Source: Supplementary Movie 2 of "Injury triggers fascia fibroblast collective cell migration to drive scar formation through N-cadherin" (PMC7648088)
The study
The authors image deep skin wounds in living mice and cultured skin-fascia explants to learn how fibroblasts of the subcutaneous fascia, the sheet of connective tissue beneath the skin, behave after injury. They follow EPFs, a fibroblast lineage with past embryonic Engrailed-1 expression, which their earlier work linked to scars.

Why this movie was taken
It is an orientation analysis of the intravital recording in Supplementary Movie 1. A 3-mm full-thickness back-skin wound in an anaesthetised En1Cre;R26mTmG mouse was imaged through a dorsal skinfold chamber by multi-photon microscopy, 14 days after wounding, for 6 h. Only the GFP channel (membrane GFP, marking EPFs) is shown, as maximum projections, apparently coloured from blue (dim) to green (bright); other cells carry tdTomato, not shown. Magenta lines are computed local EPF orientations (OrientationJ); they have no arrowheads, so they give an axis, not a direction of travel. Single panel, using every 10 frames of the recording. No clock or scale bar is visible; the wound centre is not marked.

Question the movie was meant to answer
How are EPFs in the wound oriented relative to one another, and do their orientation and the area they occupy change over the recording?

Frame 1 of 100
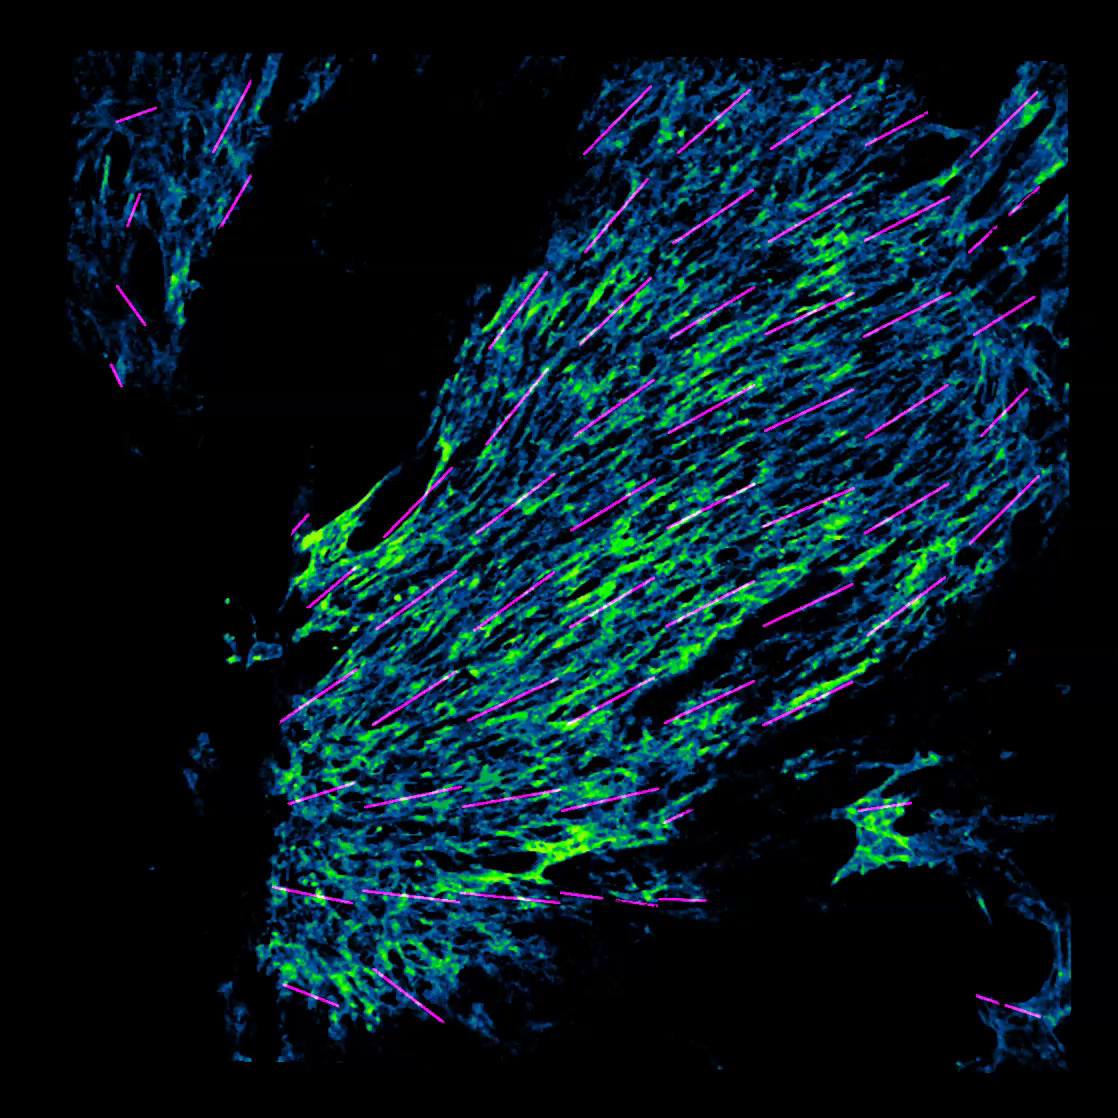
The fibroblasts here are EPFs. Cre expressed from the Engrailed-1 locus in their embryonic ancestors permanently switched their membrane reporter from tdTomato to GFP, so GFP records lineage, not current activity. Brighter patches probably mean more overlapping membrane or shallower cells. The dark gaps are mostly not empty of EPFs: the full recording of this field, Supplementary Movie 1, shows dimmer EPFs across nearly all of them at this time, so this view draws only part of the population. In other work, fascia EPFs move collectively, held together by N-cadherin, and drag matrix into wounds (PMC10461395). The recording tests whether the EPFs' shared axis and occupied area change over 6 h.

At the start, the EPFs already form a dense, ordered sheet. Most are slender and closely packed along one oblique axis, which neighbouring orientation lines share across many cell lengths. Toward one end this axis turns gradually and the cells fan out; in the close-up they make a more net-like mesh there, with rounder gaps. Smaller groups appear apart from the sheet with differing axes. Such long-range order suggests cells mechanically coupled through contacts or shared matrix, perhaps under tension, but one frame cannot show movement or contraction, or which way the wound centre lies.

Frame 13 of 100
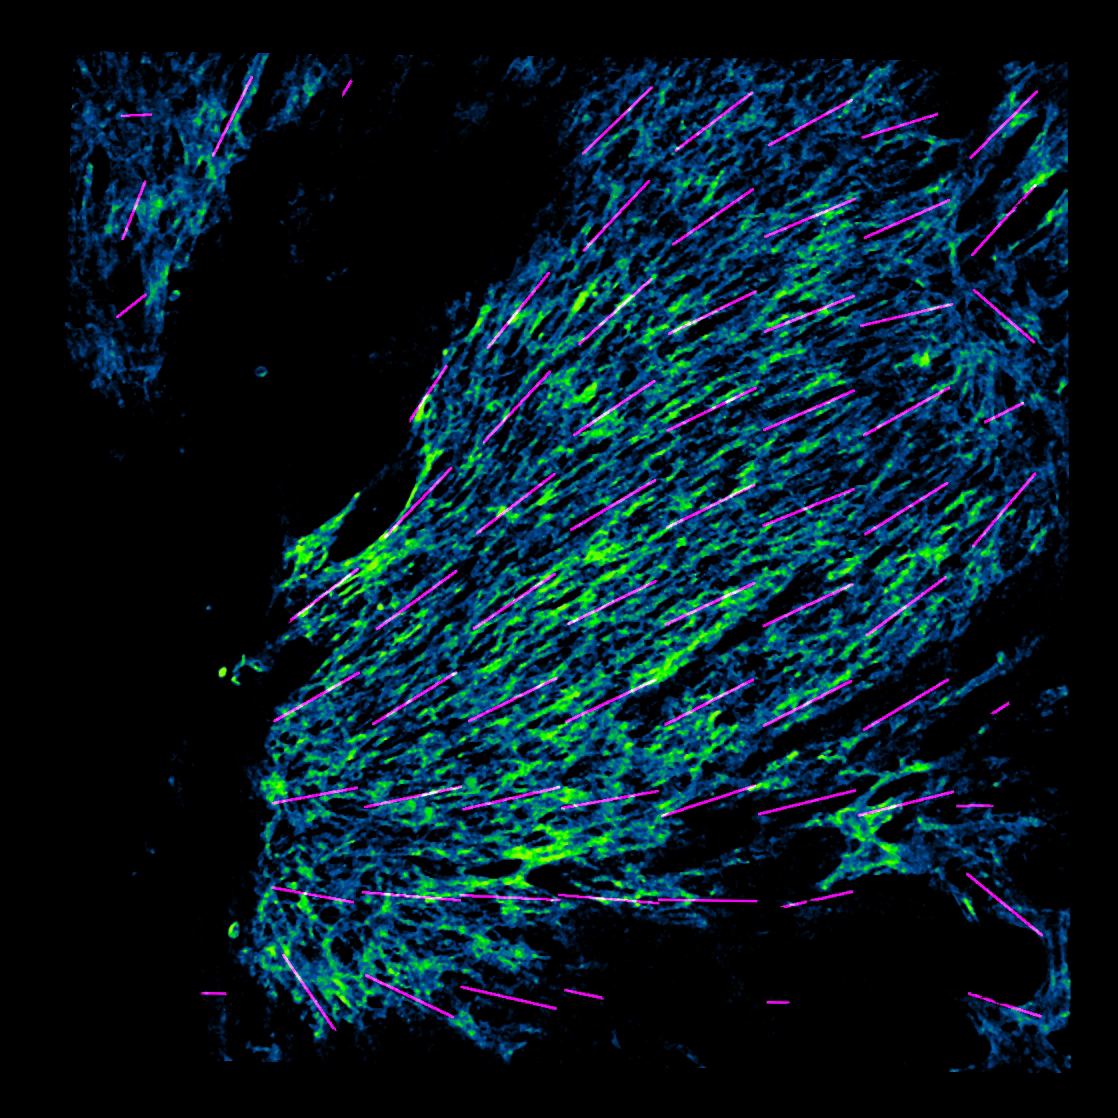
The EPF sheet is moving as one body toward its fan-shaped end. Patches in the core, the cluster across the cleft and the group across the gap all shift the same way, by about 2% of the imaged width, or two or so cell widths, in the 51 min between sampled images. The direction lies close to the cells' own axis, and orientation lines in the core barely turn, as expected if coupled cells travel together along aligned contacts or matrix. Sliding of the whole skin could add to this shift.

At the flank facing the cluster, dim slender cells now appear in much of the dark cleft, thin strands nearly bridge to the cluster, and most new lines follow the sheet's axis. The full recording shows EPFs in this cleft from the start, so they were probably revealed by a change in the layers drawn rather than arriving. At the opposite margin, one local axis swings across its neighbours, so the displayed order is weaker at the edges.

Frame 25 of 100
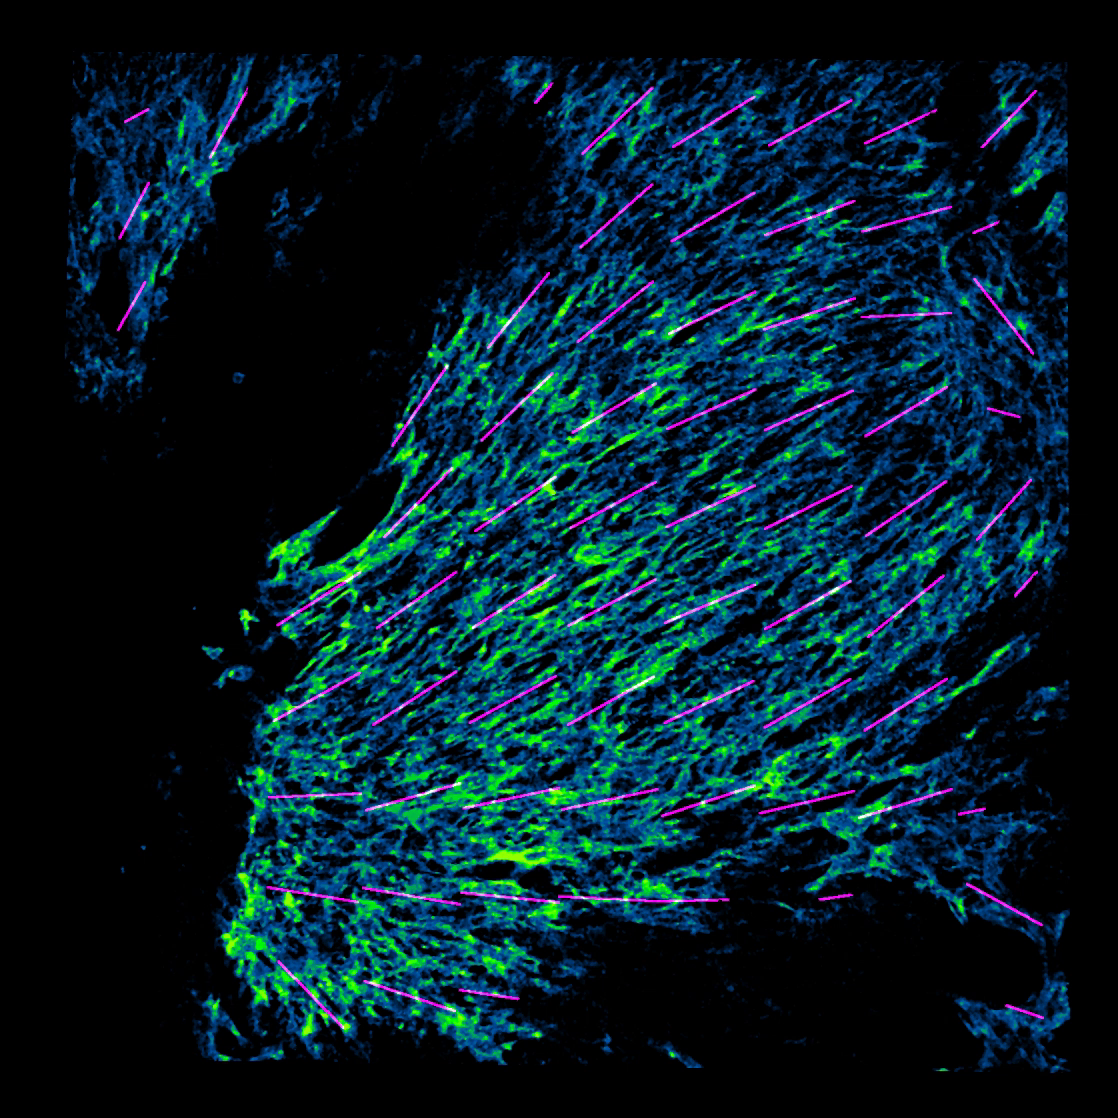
The EPF sheet keeps travelling toward its fan-shaped end while its core holds its axis. The fan's margin, the arched strand of EPFs along the edge, patches deep in the sheet and the group across the gap all move the same way by roughly 1.5% of the imaged width over these 51 min, and the margin opposite the fan moves slightly less. The edge is therefore mostly carried with the tissue rather than crawling out ahead of it. Collective migration could do this, as could a pull on the tissue or sliding of the skin.

Brightly labelled cells also crowd the fan's corner, more than this shift alone would bring. The full recording already shows EPFs there, so a change in the layers drawn probably contributes, as it does beside the formerly isolated cluster, where more cells appear.

Core orientation lines scarcely turn, but those at the fan's edge rotate slightly and several near the opposite margin swing, so displayed order remains weakest at the boundaries.

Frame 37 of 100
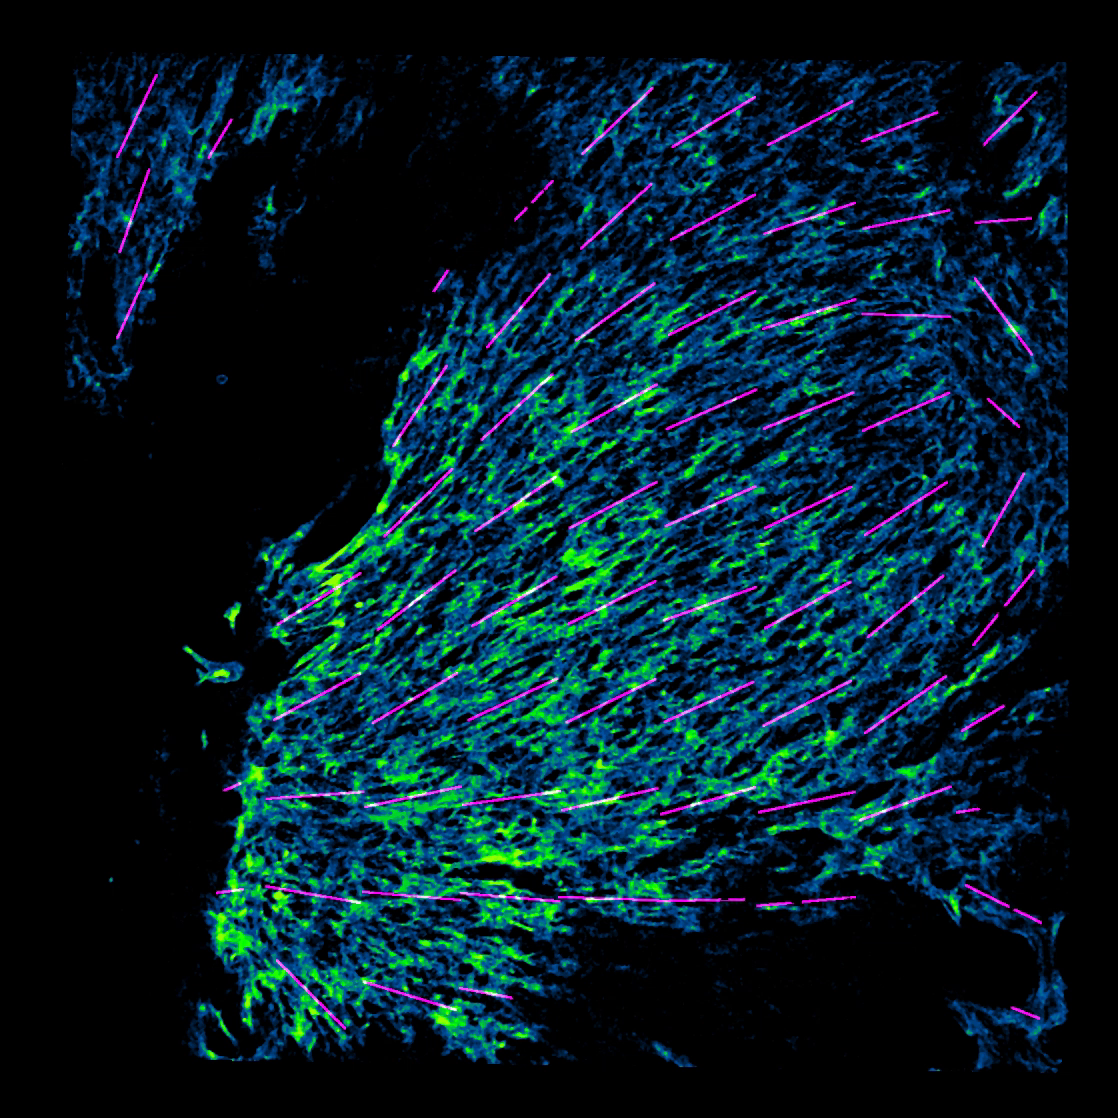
The EPF sheet is still being carried toward its fan-shaped end, and the movement is now clearly graded. The flank facing the empty gap, the core and the EPF group across the gap shift by a little over 1% of the imaged width, while EPFs near the margin opposite the fan shift distinctly less. The fan's edge advances by about the same one to two cell widths as the tissue behind it, so displacement accounts for most of this step. A graded shift fits lengthening of the sheet along its axis, from a pull or faster migration at the fan end; sliding of the whole skin alone would move every part equally.

Some EPFs also change shape: one seemingly detached cell now shows a longer outward process, and the concave margin carries a tighter bright strand, as if under tension.

Core orientation is essentially unchanged. At the opposite margin several axes turn and additional lines appear, so EPFs there now follow a smoother arc around the sheet.

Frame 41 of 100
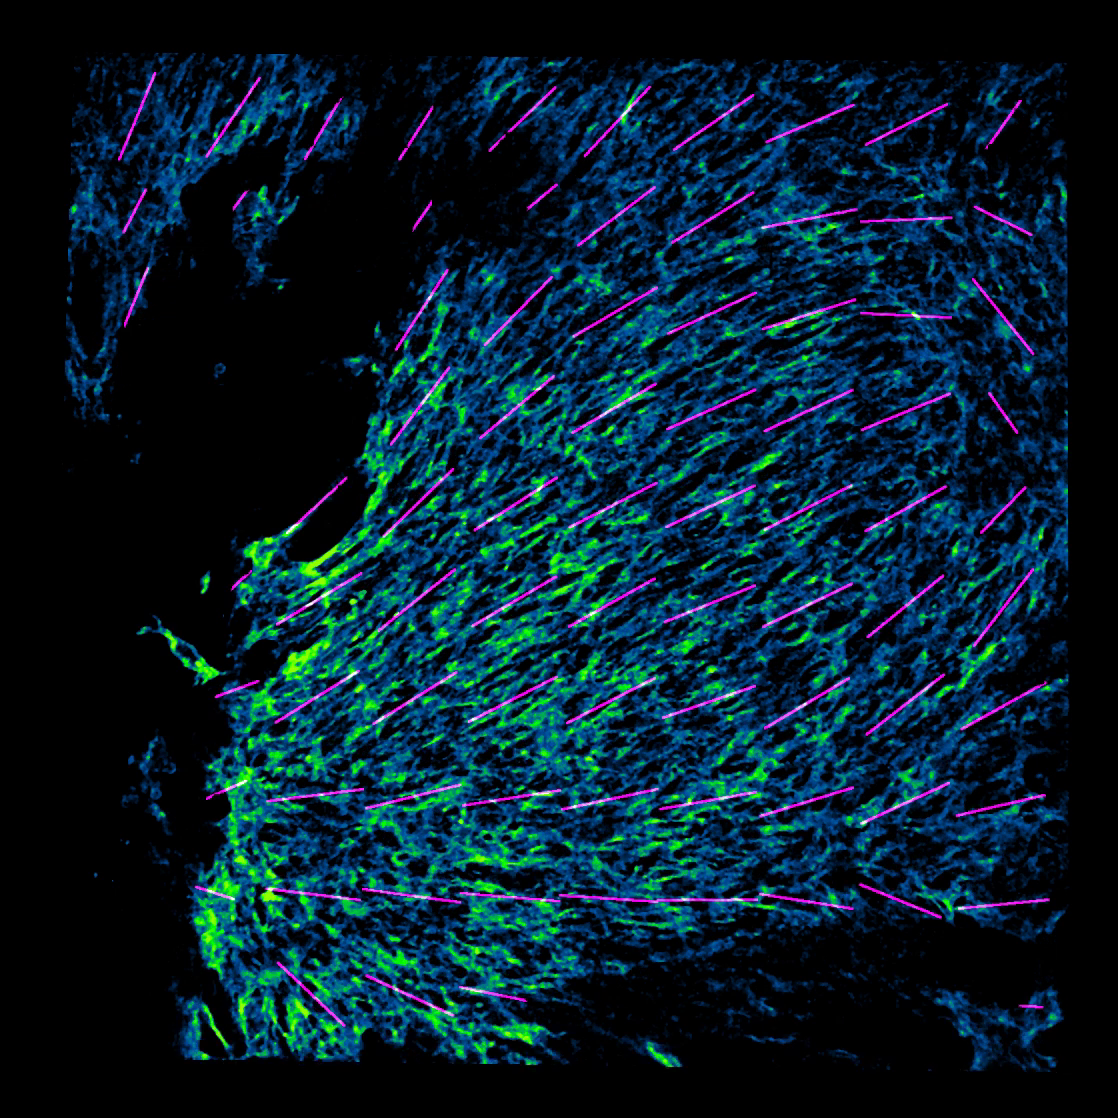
The EPFs continue to travel toward the fan-shaped end without giving up their shared axis. The core and the group across the gap shift by another 1% or so of the imaged width, and the fan's edge advances by slightly more than the tissue just behind it, leaving a small part for local crawling or for cells newly drawn at the edge. One seemingly detached EPF just beyond the edge changes shape: its compact body is drawn out into a long, thin form, its inner end close to the sheet margin and its outer end reaching further into the gap.

EPFs also appear in the neck between the sheet and the group across the gap, and along the lower cleft. New orientation lines in the neck follow the oblique axis, consistent with guidance by aligned matrix or neighbours. But the full recording shows EPFs in both places from the start. These cells are dim, bright patches in the core have changed and part of an outlying strand has faded, so a change in the layers drawn probably explains most of this gain.

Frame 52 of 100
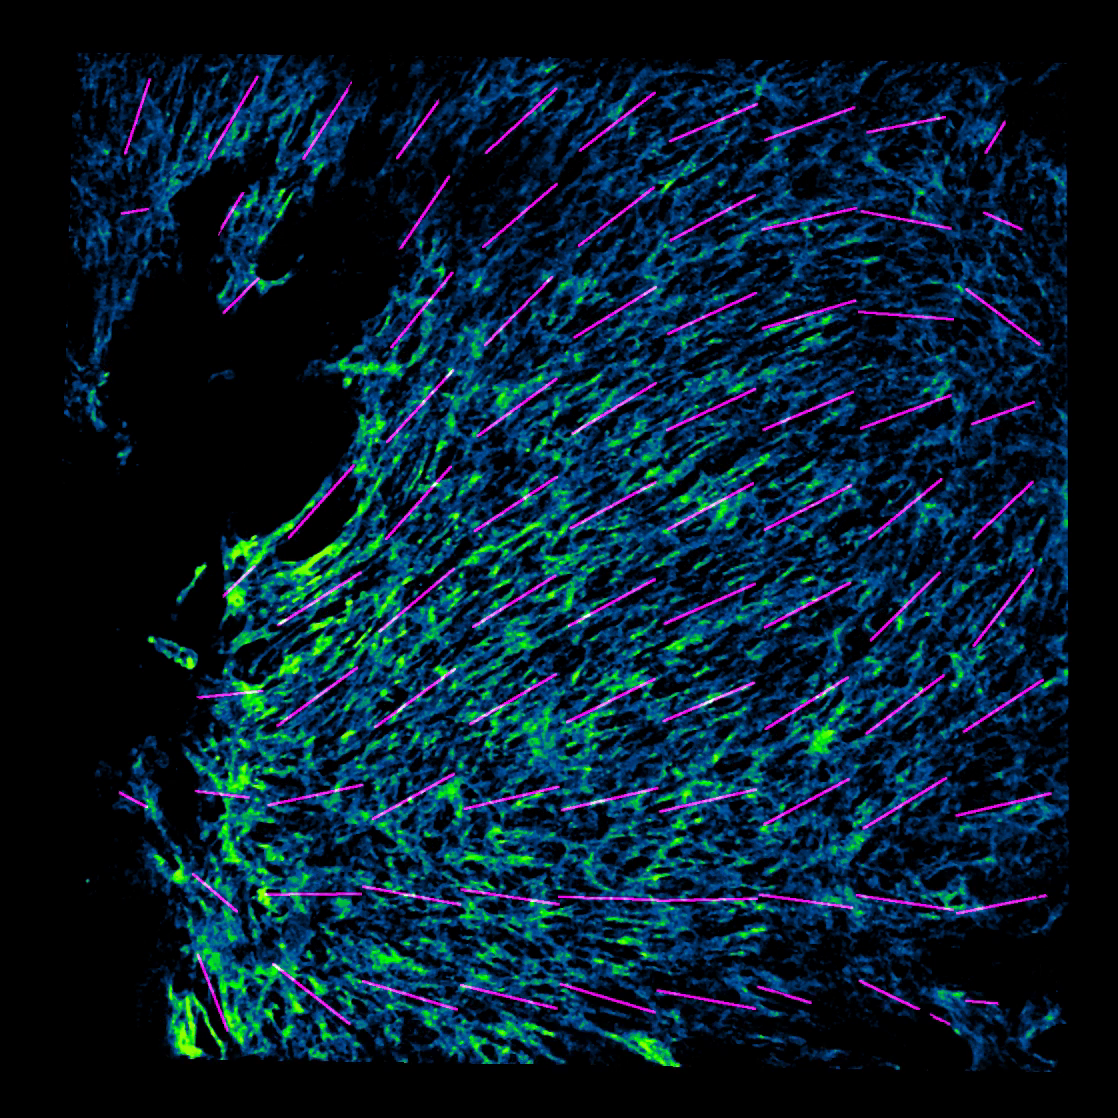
The EPF sheet goes on moving toward the fan-shaped end, more slowly than at first, while the core keeps its axis: the core shifts by about 1% of the imaged width in these 51 min. The fan's edge and concave margin reach further than that, the group across the gap gains slender cells, and dim EPFs fill much of the lower cleft. New orientation lines in the cleft continue the neighbouring arc, as if shared matrix or contacts align these cells. At the opposite margin, one axis that had run across its neighbours now nearly matches them.

Seemingly detached EPFs remodel individually: the stretched cell shortens, mostly at the end nearest the sheet, while a small body nearby becomes a spindle roughly parallel to the sheet's axis. That favours active protrusion and retraction over passive stretching alone.

The faded outlying strand returns, now joined to the fan's edge, while bright patches in the fan dim. In the full recording the cleft holds about as much EPF signal as at the start, so its filling here most likely reflects layers coming into view, not migration into empty space.

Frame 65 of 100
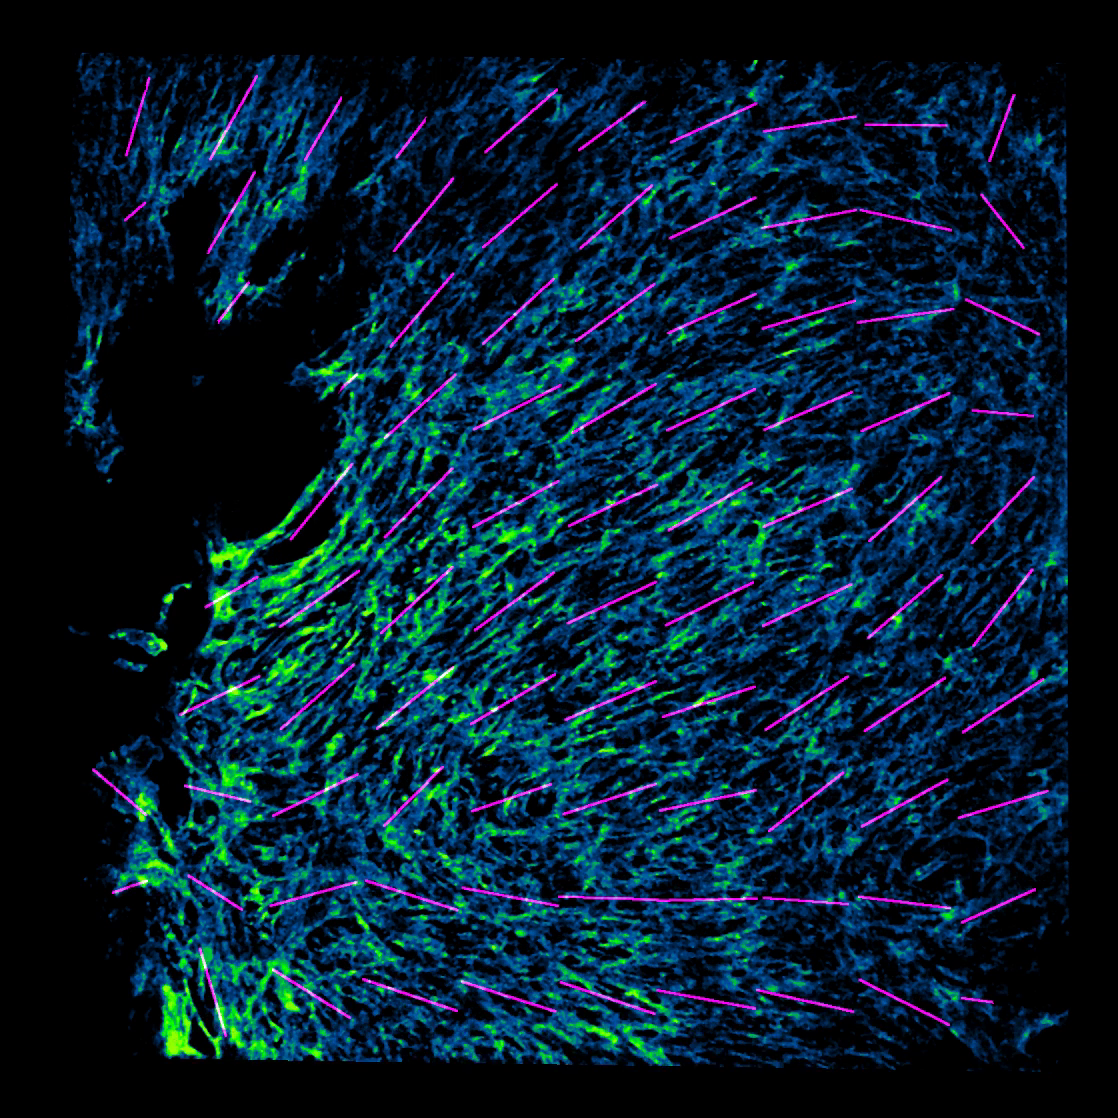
The EPFs continue to move outward at the fan-shaped end, combining tissue displacement with shape change. The core, concave margin, outlying strand and small round body in the gap all shift the same way, the core by about 1% of the imaged width. The fan's edge gains more than this, probably because resident EPFs at other depths are also coming into view: the full recording shows EPFs beyond that edge from the start. The previously shortened cell now sends a thin process far ahead of the sheet, and its spindle-shaped neighbour bends into an arc, which passive drift would not readily explain.

At the fan's edge, one axis that lay at a shallow angle to the core turns toward the core's direction, as if cells there are aligning along shared tension. Just inside, others turn differently where rounder gaps open, so order does not improve everywhere. Core lines hardly turn.

EPFs also bridge more of the neck and lower cleft, yet the formerly isolated cluster largely fades, so the layers drawn are still changing and the area gain cannot be read as migration.

